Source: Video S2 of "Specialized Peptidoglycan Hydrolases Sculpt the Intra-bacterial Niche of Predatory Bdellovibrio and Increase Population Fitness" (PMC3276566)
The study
Bdellovibrio bacteriovorus is a small bacterium that preys on other Gram-negative bacteria. The authors study two of its genes, bd0816 and bd3459, which resemble genes for peptidoglycan-cutting enzymes (PBP4 type), and compare wild type with deletion mutants during attack on prey.

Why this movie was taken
It is a wild-type example, with no gene deleted, on Acinetobacter baumannii. This prey was compared with E. coli because a larger share of its wall peptides is cross-linked (about 61% against 33%). Single-panel, unlabelled, greyscale phase-contrast time-lapse; no fluorescent marker. Predator and prey were mixed, left about 10 min, then placed on a 1% agarose-Ca/HEPES pad and viewed with a 100x objective. The methods give one image per minute; playback is 7 frames per second. Some file frames are repeats, and no clock is printed, so exact times are unsure. Scale bar 2 µm. The caption points to the left-hand prey cell, with an attached Bdellovibrio; the right-hand cell is not described.

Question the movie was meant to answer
What happens to the attached predator and to the shape of the prey cell over time, and how do any changes in the two relate in timing?

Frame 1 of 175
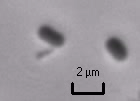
Bdellovibrio has caught an Acinetobacter baumannii cell but not yet entered it. The thin predator, just over 1 µm of it visible, touches the side of the left-hand prey near one pole with one end, while its body lies wholly outside. The prey is still a straight-sided rod, roughly 1.8 by 0.9 µm and evenly phase-dark, so its wall still holds its shape and its dense cytoplasm shows no sign of lysis.

In other prey, notably E. coli, Bdellovibrio attaches by its non-flagellar pole, opens a small pore through the outer membrane and peptidoglycan, and squeezes into the periplasm. It reseals the hole and digests the prey from there. The prey usually rounds into a bdelloplast, because the peptidoglycan mesh that keeps it rod-shaped is loosened. PBP4-type enzymes such as Bd0816 and Bd3459 could do this by cutting peptide cross-links, and Acinetobacter's more cross-linked wall gives them more to cut. This wild-type movie tests whether rounding comes before, during or after entry.

The right-hand cell is plumper and more oval, with no predator visible outside. It may be a naturally short coccobacillus or a prey invaded during the mixing period; one frame cannot decide.

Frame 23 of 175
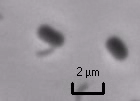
The predator is still in the attachment stage: Bdellovibrio keeps hold of the same spot near one prey pole, and none of its body has gone in, with about 1.2 µm still outside. Its free end has swung by a modest angle, and the cell now looks curved rather than straight. A vibrioid cell held at one pole would look like this if it pivoted or rolled on its anchor, so the hold appears firm but flexible. In other work, type IV pili at the non-flagellar pole are needed for entry. Pore-making may already be under way at the contact, but phase contrast cannot show it.

The prey has kept its rod shape and dark cytoplasm, so attachment alone has not brought visible rounding. Any wall cutting so far must be too local or too slight to release the rod shape. The right-hand cell is also unchanged, which leaves its status open. Other small, thin cells, probably unattached Bdellovibrio, come and go nearby.

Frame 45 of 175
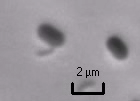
The prey wall appears to be starting to yield while Bdellovibrio is still outside. The left-hand Acinetobacter has become slightly wider and less straight-sided, with little change in length, and its cytoplasm looks a little paler. The change builds gradually over the later part of the interval. Focus drifts, but the neighbouring cell stays about as wide and dark as before, so focus alone is an unlikely cause.

The predator keeps the same hold near the pole, with about 1.2 µm still exposed, so measurable entry has not begun. If the widening continues, rounding will have started before entry, and the predator's bulk inside cannot be what causes it. A likely explanation is that secreted enzymes, possibly Bd0816 and Bd3459, are reaching the periplasm from the attachment site and cutting peptide cross-links. Turgor could then stretch the weakened mesh sideways, and the paling would fit a diluted cytoplasm. The movie shows the shape change, not the enzymes.

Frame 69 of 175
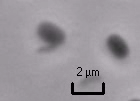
The Acinetobacter wall continues to yield with Bdellovibrio still largely outside, which strengthens the case that rounding starts before entry. The prey has gone from a slightly swollen rod to a broad oval: it widens from roughly 0.93 to 1.03 µm with little change in length, and does so steadily, much of it before the middle of the interval. Its cytoplasm is also paler. Defocus near the end exaggerates both, but the neighbouring cell, blurred in the same way, stays narrow and dark, so the change is specific to the attacked prey.

Roughly 1 µm of predator remains exposed, and its free end has barely moved toward the prey. The slightly shorter visible length could be the swelling prey covering the contact, or the very start of entry.

Widening along the whole cell, rather than a bulge at the contact, suggests that cross-link cutting has spread through the periplasm. Bd0816 and Bd3459 are plausible agents, but this movie cannot identify them. The cell has not burst, so the weakened wall and membranes still contain its contents.

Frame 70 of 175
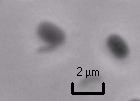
Neither the Acinetobacter prey nor its attached Bdellovibrio changes over this single step. The prey remains a pale, broad oval, and the predator still has about 1 µm of its body outside, held at the same place near the pole. The two frames are the same camera image held on screen, so no biological time passes between them, and the stillness does not show that rounding has paused or that entry has stalled.

The order of events therefore stands as before: the prey has widened while most of the predator is still outside. Whether the predator's tip has begun to pass through the wall remains undecided.

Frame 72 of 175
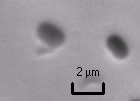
The attack has not visibly advanced: Bdellovibrio is still held near the same prey pole with about 1 µm of its body outside, and the Acinetobacter cell has neither rounded further nor burst. The predator looks fainter and its free end sits slightly differently, but the bright edge that appears along both prey cells at the same moment points to a change of focus, not to entry or loss of predator contents.

The new focus does give a useful check on the wall. With its outline clearer, the attacked prey is still a broad oval and paler than its neighbour, which stays narrower and dark. This supports the earlier reading that the widening is real, and that the peptidoglycan has yielded while most of the predator remains outside. Cross-link cutting is still the probable cause, but the contact is not clear enough to show whether the predator's tip has begun to pass through.

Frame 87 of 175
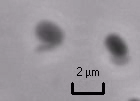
The attacked Acinetobacter wall keeps yielding while Bdellovibrio remains outside. The prey widens by nearly a tenth over this interval, from about 1.03 to 1.12 µm, without lengthening, and its outline is clearly rounder; the neighbour's cytoplasm keeps its width, so this is not blur alone. The predator keeps about 0.9-1 µm of its body outside. It lies a little closer to the prey's flank, as expected if the prey is swelling toward it, although it may also be pivoting on its anchor or starting to enter. Defocus blurs that junction, but exposed length has not clearly shortened. Rounding is therefore still well ahead of entry.

The abrupt change is at the neighbour. Its cytoplasm stays dark and narrow until the last step, when a pale, rounded body about 1 µm across appears at one pole. A nearby curved cell about 1.5 µm long, probably an unattached Bdellovibrio, vanishes at the same step. The predator may have moved to that pole and been caught partly end-on or out of focus. Alternatively, the envelope may have bulged into a bleb there, with little cytoplasm inside. Whether the pale body stays put, leaves or grows should separate these. Until then the neighbour is a less secure control, though its steady width beforehand still supports the earlier comparison.

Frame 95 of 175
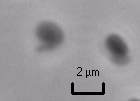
The attacked Acinetobacter keeps rounding slowly, while the Bdellovibrio has still not clearly gone in. The prey is now a little closer to circular and slightly paler, as expected if its peptidoglycan is still loosening under turgor. Less of the predator shows, perhaps 0.7-0.9 µm, but its free end has hardly moved. The swelling prey is therefore probably covering the contact, although the start of entry is possible. Rounding still leads entry.

At the neighbour's pole the pale body has stayed put without growing, so a swimmer merely passing by is unlikely. It darkens gradually while the adjoining cytoplasm pales slightly, and the boundary between them softens. Cytoplasm may be spreading into a bulge where the wall has weakened, or a predator caught there may be shifting its tilt; focus drift could add to the blending. I cannot yet separate these, so this cell remains a weak control.

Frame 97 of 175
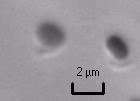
Neither attack visibly advances, and the abrupt change of appearance comes with a refocus. At the new focus the attacked Acinetobacter is still a broad, pale oval that has not burst, so its loosened wall still contains the cell. Its Bdellovibrio looks fainter but remains as a thin body along the same flank, partly set off from the prey by a bright fringe. At least part of the predator is therefore still outside, and the fading cannot be read as entry.

The neighbour is more informative. Its cytoplasm is again dark with a sharply rounded pole, and the pale body now shows as a thin, faint crescent lying across that pole, beyond a lighter gap. My earlier suggestion that cytoplasm was spreading into a bulge now looks unlikely; the softened boundary was probably blur. The crescent resembles the known predator at this same focus, so a second Bdellovibrio held at the pole is the better guess, though an empty-looking envelope bleb is not excluded.

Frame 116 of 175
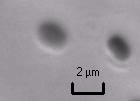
Bdellovibrio now enters the Acinetobacter cell, well after the wall yielded. Its free end draws steadily toward the contact near the prey pole: the exposed body shortens by frame 103, is a short stub at 107 and a trace at 110, and is gone by 113. Progressive shortening toward the anchor fits a predator pulling itself through a pore, and argues against detachment. Focus loss is unlikely, because the thin crescent at the neighbour's pole stays visible. These file frames hold only three or four successive camera images, so at one image per minute entry takes roughly 3-4 min, quick compared with the long attached phase.

The prey was already a broad oval, and its width stays near 1.15 µm as the predator's bulk goes in, so rounding cannot be a result of occupancy. Wall loosened beforehand, probably by cross-link cutting, may make room in the periplasm. The prey does not burst, which fits a resealed pore, though neither the seal nor the predator inside is resolved. The neighbour stays narrow and dark, while its crescent, steady until about frame 110, starts to creep round the pole toward the flank by frame 115.

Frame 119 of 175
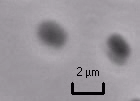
The attacked Acinetobacter is holding together as a broad oval with no Bdellovibrio visible outside, and a change of focus during this interval makes the case for entry stronger. At a similar focus around frame 95, the exposed predator showed clearly against the flank. Here the same flank and pole are bare, so the predator has not merely slipped out of the focal plane. It is most likely now in the prey's periplasm, although it is not resolved there. The prey has neither burst nor clearly changed shape, so its weakened envelope still contains the cell after invasion.

The neighbour's pale polar body reappears as a rounded grey mass against the dark cytoplasm, where a thin crescent lay at the previous focus. Because the look switches with focus, this is not growth or cytoplasm flowing out. Its position has changed, however: compared with frame 95 at similar focus, the mass lies about 25° further round the cell, spreading from the pole on to the adjoining flank. The companion is therefore mobile rather than a fixed bulge, which suits a second predator moving along the cell, though a bleb that slides is not excluded.

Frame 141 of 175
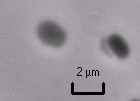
The invaded Acinetobacter has settled into a stable bdelloplast-like state: it stays a broad, pale oval, neither bursting nor clearly rounding further, and no Bdellovibrio reappears outside. Most of the visible shape change therefore came before entry. The predator is probably in the periplasm, but neither it nor any digestion of the prey is resolved.

The event now is at the neighbour. Its pale companion leaves the pole altogether and shifts nearly 1 µm round to the flank, mostly between frames 123 and 130, continuing the way it had begun to creep; it then stays on the flank, leaving the pole bare. The dark cell hardly turns, so this is more than a focus effect, and a fixed wall bulge becomes unlikely. A second predator swinging on its anchor, or moving over the surface before committing to a site, would fit; so might a bleb sliding in the fluid outer membrane, or a predator inside an expanded periplasm. The thin outer arc seen by frame 141 does not decide between them. The neighbour's cytoplasm remains dark and narrow.

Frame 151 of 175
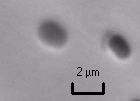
The invaded Acinetobacter remains a stable, unburst oval with no Bdellovibrio outside, so the loosened wall still contains the cell well after entry. Nothing in its outline suggests a second phase of swelling, and any digestion inside is unresolved.

The neighbour's companion is still mobile, and it keeps going the same way. Until frame 150 it lies along the flank as a thin arc, with a paler gap between it and the dark cytoplasm. By frame 151 it has advanced to the shoulder of the far pole, opposite the pole where it first appeared, leaving much of the flank bare. A bright fringe appears there at the same step, so focus may exaggerate the shift, but the cell itself hardly turns.

Travel onward in one direction, from one pole along the flank toward the other, is hard to explain by a body swinging about a single anchor near the first pole. It fits better with a curved Bdellovibrio moving over the prey surface and not yet committed to an entry site; one shifting within a widened periplasm, or a sliding outer-membrane bleb, remains possible. The paler gap would suit either a curved predator or a lifted envelope, so I cannot choose firmly. The neighbour's cytoplasm stays narrow and dark, without the broad rounding of the invaded prey.

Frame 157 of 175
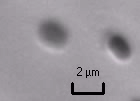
The invaded Acinetobacter is holding steady: it stays a pale, broad oval, unburst, with no Bdellovibrio outside. Its softer edge is shared with the neighbour and comes from focus drift, so it is not evidence of further wall loosening or lysis. The long plateau after entry fits an envelope that was remodelled mainly beforehand and still contains the cell. Any digestion within remains unresolved.

At the neighbour, the companion stays beside the shoulder between pole and flank, where it had moved by frame 151. Its thin outer arc is visible until about frame 154, then fades into a diffuse grey patch as focus softens. This fading cannot be read as entry: the first predator's entry was recognised by steady shortening toward its anchor, which is not seen here. The neighbour's cytoplasm remains dark and narrow, so whether the companion is a second predator or a lifted piece of envelope is still open.

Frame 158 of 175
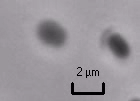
Neither cell visibly advances over this single step; the abrupt difference is a refocus, seen in both cells as the bright fringe along their lower edges disappears. The invaded Acinetobacter is still a broad, pale oval, unburst and with no Bdellovibrio on its flank or pole. Its loosened envelope therefore still contains the cell, and the bare surface at yet another focus again supports entry rather than a predator hidden out of plane.

The neighbour's companion is again distinct at the same shoulder, confirming that its fading by frame 157 was blur and not entry. It now appears as a pale grey cap with a slightly darker curved outer edge, broader than the first predator looked when attached. That shape leans a little toward a lifted envelope or bleb, possibly with a predator inside, but a curved Bdellovibrio lying partly out of focus could look similar. The neighbour's cytoplasm remains dark and narrow.

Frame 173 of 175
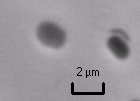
The companion at the neighbouring Acinetobacter now looks most like a mobile, curved Bdellovibrio. After holding still at the far-pole shoulder until about frame 168, it is centred over that pole at frame 169 and reaches the opposite shoulder by frame 173, where it shows as a discrete dark arc roughly 1.4 µm long. That is about 1 µm in two successive camera images, roughly 0.5 µm per minute. My earlier lean toward an envelope bleb is therefore weakened. A swing on a fixed anchor also fits poorly, because midway the arc extends to both sides of the pole and it has travelled about halfway round the cell in one direction since it appeared. A predator gliding over the outside is the simplest reading: it arrived just as a free curved cell of similar length vanished nearby, no companion was visible around this cell before then, and the cytoplasm has kept its size. Bdellovibrio is known to glide slowly on surfaces (PMC3983030). The paler gap leaves a predator in an enlarged periplasm possible, but no outer envelope is resolved.

The first prey stays a pale, unburst oval with a bare surface, long after entry. The order there is unchanged: attachment, gradual rounding, then quick entry, and a stable shape.

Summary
Bdellovibrio remodels its prey's wall from outside, then moves in. At frame 1 the predator is held near one pole of a rod-shaped, phase-dark Acinetobacter. The rod shape, about 0.82 µm wide, persists through frame 23. Widening starts at about frames 33-37; by frame 45 the prey is slightly wider, and by frames 69-70 it is a pale, broad oval about 1.03 µm wide with about 1 µm of predator still outside. Rounding continues to about frame 95, when the prey is about 1.15 µm wide. The exposed predator then shortens toward its anchor from about frame 101-103 and is gone by 113. The prey remains an unburst oval, about 1.2 µm wide, to frame 173. The 175 file frames hold only about 50 different images, each shown for three or four frames. At one image per minute the movie spans about 49 min: widening starts near 10 min and entry runs from about 28 to 32 min, not counting the mixing time beforehand.

The probable mechanism is secreted enzymes cutting peptide cross-links, so that turgor widens the softened peptidoglycan and makes room for the predator. Bd0816 and Bd3459 are the candidates: other work assigns prey rounding to these two DD-endopeptidases (PMC4686830), and a mutant lacking both leaves about 95% of invaded prey rod-shaped (PMC10127604). Enzymes, pore, resealing and digestion are all invisible here. The neighbouring cell, joined by a mobile companion from frame 87, stays narrow and dark.

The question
The attached predator disappears into the prey, and the prey changes from rod to oval, with roughly four fifths of the widening before entry. Widening begins by frames 33-45 and is obvious at 69-70 while the predator is outside. Entry follows at about frames 101-113, lasting only 3-4 images, with little further shape change through 173. Rounding therefore leads entry by roughly 18 min, and the predator's bulk cannot cause it. The movie answers the order clearly for this one prey, and another wild-type attack on A. baumannii in the same study (Video S5) also shows the prey widening and paling before the predator goes in. Timing is good to a few minutes: focus drift blurs the onset and hides when the tip first penetrates. The predator is not resolved inside, so entry is inferred from its shortening and the bare surface afterwards. A single wild-type cell cannot show which genes are responsible.

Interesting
1. The prey pales as it widens, before entry. Its cytoplasm may be diluted by water uptake, or leaking solutes. I am fairly sure of the paling, because the neighbour stays dark, but unsure of the cause. Quantitative phase imaging with a cytoplasmic fluorescent protein would separate dilution from leakage.

2. The whole cell widens, with no bulge at the contact, then stops near an oval. Wall cutting may spread through the periplasm and then be limited. The shape change is clear; the limit is a guess. Fluorescent D-amino acid-labelled prey walls and tagged predator enzymes could map cutting over time.

3. The neighbour's companion travels about halfway round the cell, always in the same direction: from one pole to the flank (frames 112-130), on to the far-pole shoulder (151), then over that pole to the other shoulder (169-173). It appeared at frame 87 just as a free curved cell of similar length vanished nearby, so an outside predator gliding over the surface without committing to entry is the best reading. A predator in an enlarged periplasm or a sliding bleb is less likely. Motion is certain, location is not. Predator and prey outer-membrane labels would decide, and pilus or gliding mutants could test the mechanism.

